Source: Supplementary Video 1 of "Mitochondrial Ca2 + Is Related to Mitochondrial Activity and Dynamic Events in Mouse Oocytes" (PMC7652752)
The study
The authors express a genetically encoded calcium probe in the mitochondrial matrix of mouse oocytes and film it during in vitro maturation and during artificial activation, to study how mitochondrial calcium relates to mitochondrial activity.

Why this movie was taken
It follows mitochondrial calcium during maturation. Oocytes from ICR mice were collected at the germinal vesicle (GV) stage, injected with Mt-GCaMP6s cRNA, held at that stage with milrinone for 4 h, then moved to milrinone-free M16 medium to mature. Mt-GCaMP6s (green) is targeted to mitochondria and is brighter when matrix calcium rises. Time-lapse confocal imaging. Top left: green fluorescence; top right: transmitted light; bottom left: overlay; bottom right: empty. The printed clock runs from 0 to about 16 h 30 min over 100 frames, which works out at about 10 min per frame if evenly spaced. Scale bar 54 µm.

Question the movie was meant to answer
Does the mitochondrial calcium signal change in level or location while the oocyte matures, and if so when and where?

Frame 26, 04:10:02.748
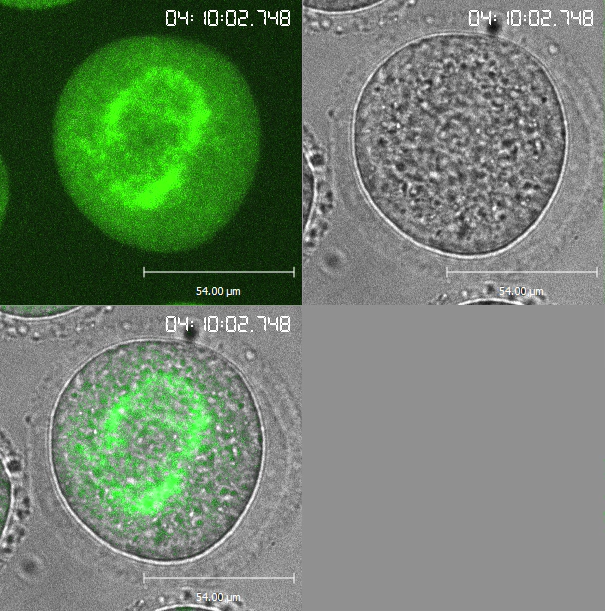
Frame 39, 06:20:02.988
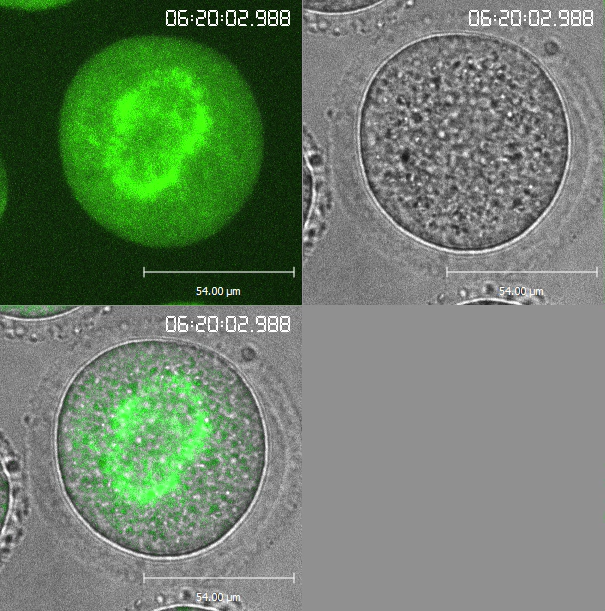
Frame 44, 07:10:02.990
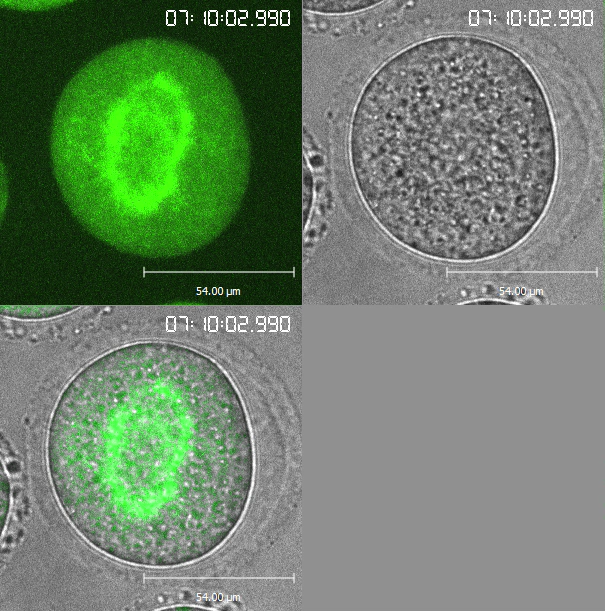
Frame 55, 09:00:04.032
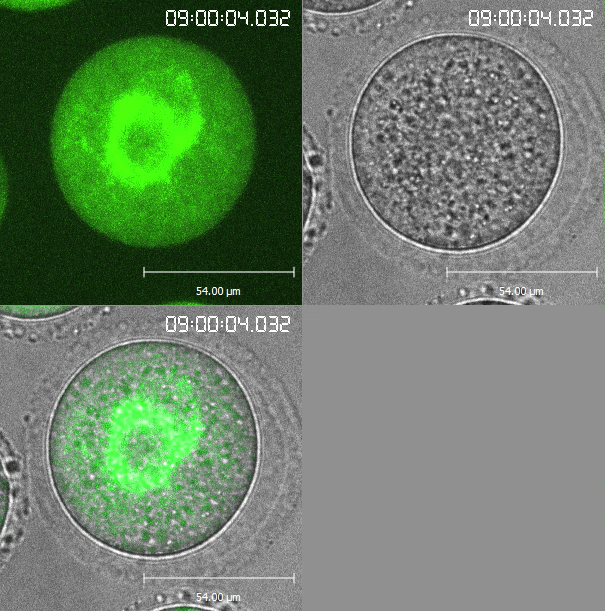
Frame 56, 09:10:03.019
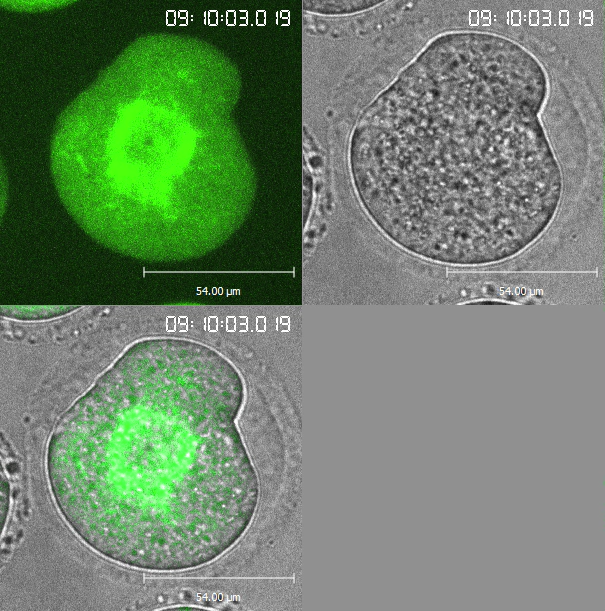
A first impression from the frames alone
The mitochondrial ring is polarised about six hours before division, with its dense end opposite the future polar body. Seen: from about 3 h 10 min the ring has a dense mass at one end and a thin arc at the other. Despite tilting and compacting, it keeps this polarity to 8 h 20 min, then becomes a dense ring with a faint loop extending from it. At 9 h 10 min to 9 h 20 min the polar body emerges on the thin-arc and loop side, and the dense mass stays in the oocyte. Established: in mouse oocytes, actin and vesicles behind the trailing pole have been linked to spindle migration. Inference: the mitochondrial asymmetry may report, or help set, the division axis well before visible migration. The earlier notes describe the dense end and the division but do not connect them. This is one cell and one optical section, so coincidence is possible.

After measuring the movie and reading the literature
Mitochondria denser roughly opposite the future polar body
In the one mouse egg filmed, the end of the mitochondrial ring away from the future polar body was somewhat denser by one measure, but other measures disagree and nothing shows that it sets the division direction; a mitochondrial pile-up behind the dividing apparatus is already described in print.

The tests that the claim needs could not be run: ring angle against polar body angle in many oocytes, 3D imaging, a spindle marker, a calcium-insensitive mitochondrial marker, and displacement of mitochondria. Rotation was checked up to 9:00 (within 7 degrees) but not across the division step. The sample is 1 of 1 cell.

Seen in this cell: a polar body emerges at 79 degrees. By an end-cap comparison along the ring's own long axis, the lower end is brighter in 23 of 23 sampled frames from 2:20 to 9:00, and that axis lies within 33 degrees of the polar body's antipole. At division the dense mass stays in the oocyte.

Several measurements go the other way. The end ratio is reversed at 1:40-2:00 and close to 1 at 5:20 and 7:40-8:00; bright-band area is smaller at the lower end until 3:20. Total excess inside the ring hull favours the antipole in only 9 of 43 frames, and then by under 1%. Indices on a fixed axis or from the cell centre vanish between about 7 and 8 h, and the cell-centred and near-saturated indices are slightly negative at 9:00 although the end caps differ most then. The first, looser segmentation gave little or no asymmetry. The dense side is often 40-50 degrees or more from the antipole. Clipping increases through the movie. "Keeps this polarity" is therefore too strong.

In the paper's still series, by eye, 1 of 4 other oocytes with a polar body matches clearly, 2 loosely and 1 is unclear. The clear one, Supplementary Fig. 3A, is near-even at 4 h, a U open at the top at 6 h, and its polar body forms at the opening at 8 h. That supports a bias shortly before division and counts against one six hours ahead.

The late pattern fits Duan et al. 2020, who report mitochondria becoming strongly asymmetric, denser behind the spindle, as migration starts. The source text read does not describe polarity.

That the ring encloses the spindle is inferred. That the asymmetry predicts or sets the division axis is untested; little in-plane displacement preceded division, and a mitochondrial lobe was already present at 0 h.

Conclusion: a partly confirmed observation in one cell, best read as a known asymmetry near division plus an uncertain early bias. I give the early predictive reading 8%.

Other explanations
(1) Chance or irregular assembly for the early phase, about 45%. For: one cell; a lobe already at the lower right of the nuclear ring at 0 h; the dense direction wanders. Against: lower cap brighter in 23 of 23 sampled frames from 2:20, though these are not independent.
(2) Optical section or tilt as a substantial contributor, about 35%. For: the ring changes outline and the upper loop fades; no z-stack. Against: similar U shape in 1 other oocyte.
(3) In-plane whole-cell rotation, under 10% before 9:00; untested at the division step.
(4) Matrix calcium or probe expression and not mitochondrial number, about 15%. For: GCaMP reports calcium and the authors say only some mitochondria are labelled. Against: MitoRed has a similar layout in Fig. 4, but it is potential-dependent.
(5) Metric or display effect: the sign depends on the reference used, and clipping flattens the middle and late contrast. About 25% as a main reason for the apparent persistence.
(6) Mitochondria setting the axis causally in this cell: about 5%; no perturbation.
(7) Nuclear position as a shared cause: GV only 2.6-4.4 um off centre at 115-149 deg, 36-70 deg from the PB; weak.
These overlap and do not sum to 100%.

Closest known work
Nearest: PMC6959240 (Duan et al. 2020, Nat Commun; opened, passages read; figures not viewed). Same: mouse meiosis I; mitochondria collect around the spindle over 2-3 h after GVBD, then at the start of migration become strongly asymmetric, more behind and few in front; quantified, modelled and perturbed. In their simulation asymmetry appears gradually, soon before translocation. Left as new: only the possibility that a weak bias is aligned with the future division hours before visible migration, which this movie does not establish.
PMC11095938 (FMNL2, eLife 2024; opened): mitochondria at the spindle periphery in MI; no polarity claim in the passages read.
PMC8962687 (LRRK2; not opened, abstract opening only): spindle migration and mitochondrial function.
Dalton and Carroll 2013, J Cell Sci: reference 31 of Duan et al., cited for the same organelle changes; not found or opened, a lead only.
Five searches showed no paper measuring early ring polarity against polar body site; they cover titles and abstracts only.

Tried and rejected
First segmentation: hull included stray speckles at the left, so it was replaced, but its result (about zero or negative long-axis asymmetry in most frames) went against the claim. Half-maximum ring mask and end caps were adopted afterwards; choosing them after seeing a check is a degree of freedom that weakens the 23 of 23 count. Hull-split total excess and near-saturated area and the cell-centred sector index do not support a steady or late-growing bias. The dimmest-hole position jumps at 7:20-8:50 and was not used to track the spindle. PB segmentation failed at frames 56 and 58-60. Peak intensity at the two ends is uninformative because of clipping. The PB section is large (about 50 by 20 um), consistent with little migration, but may include the junction and is not relied on.
Tests that could not be run: other cells, 3D, spindle/DNA marker, calcium-insensitive mitochondrial marker, perturbation, rotation across frame 55-56.

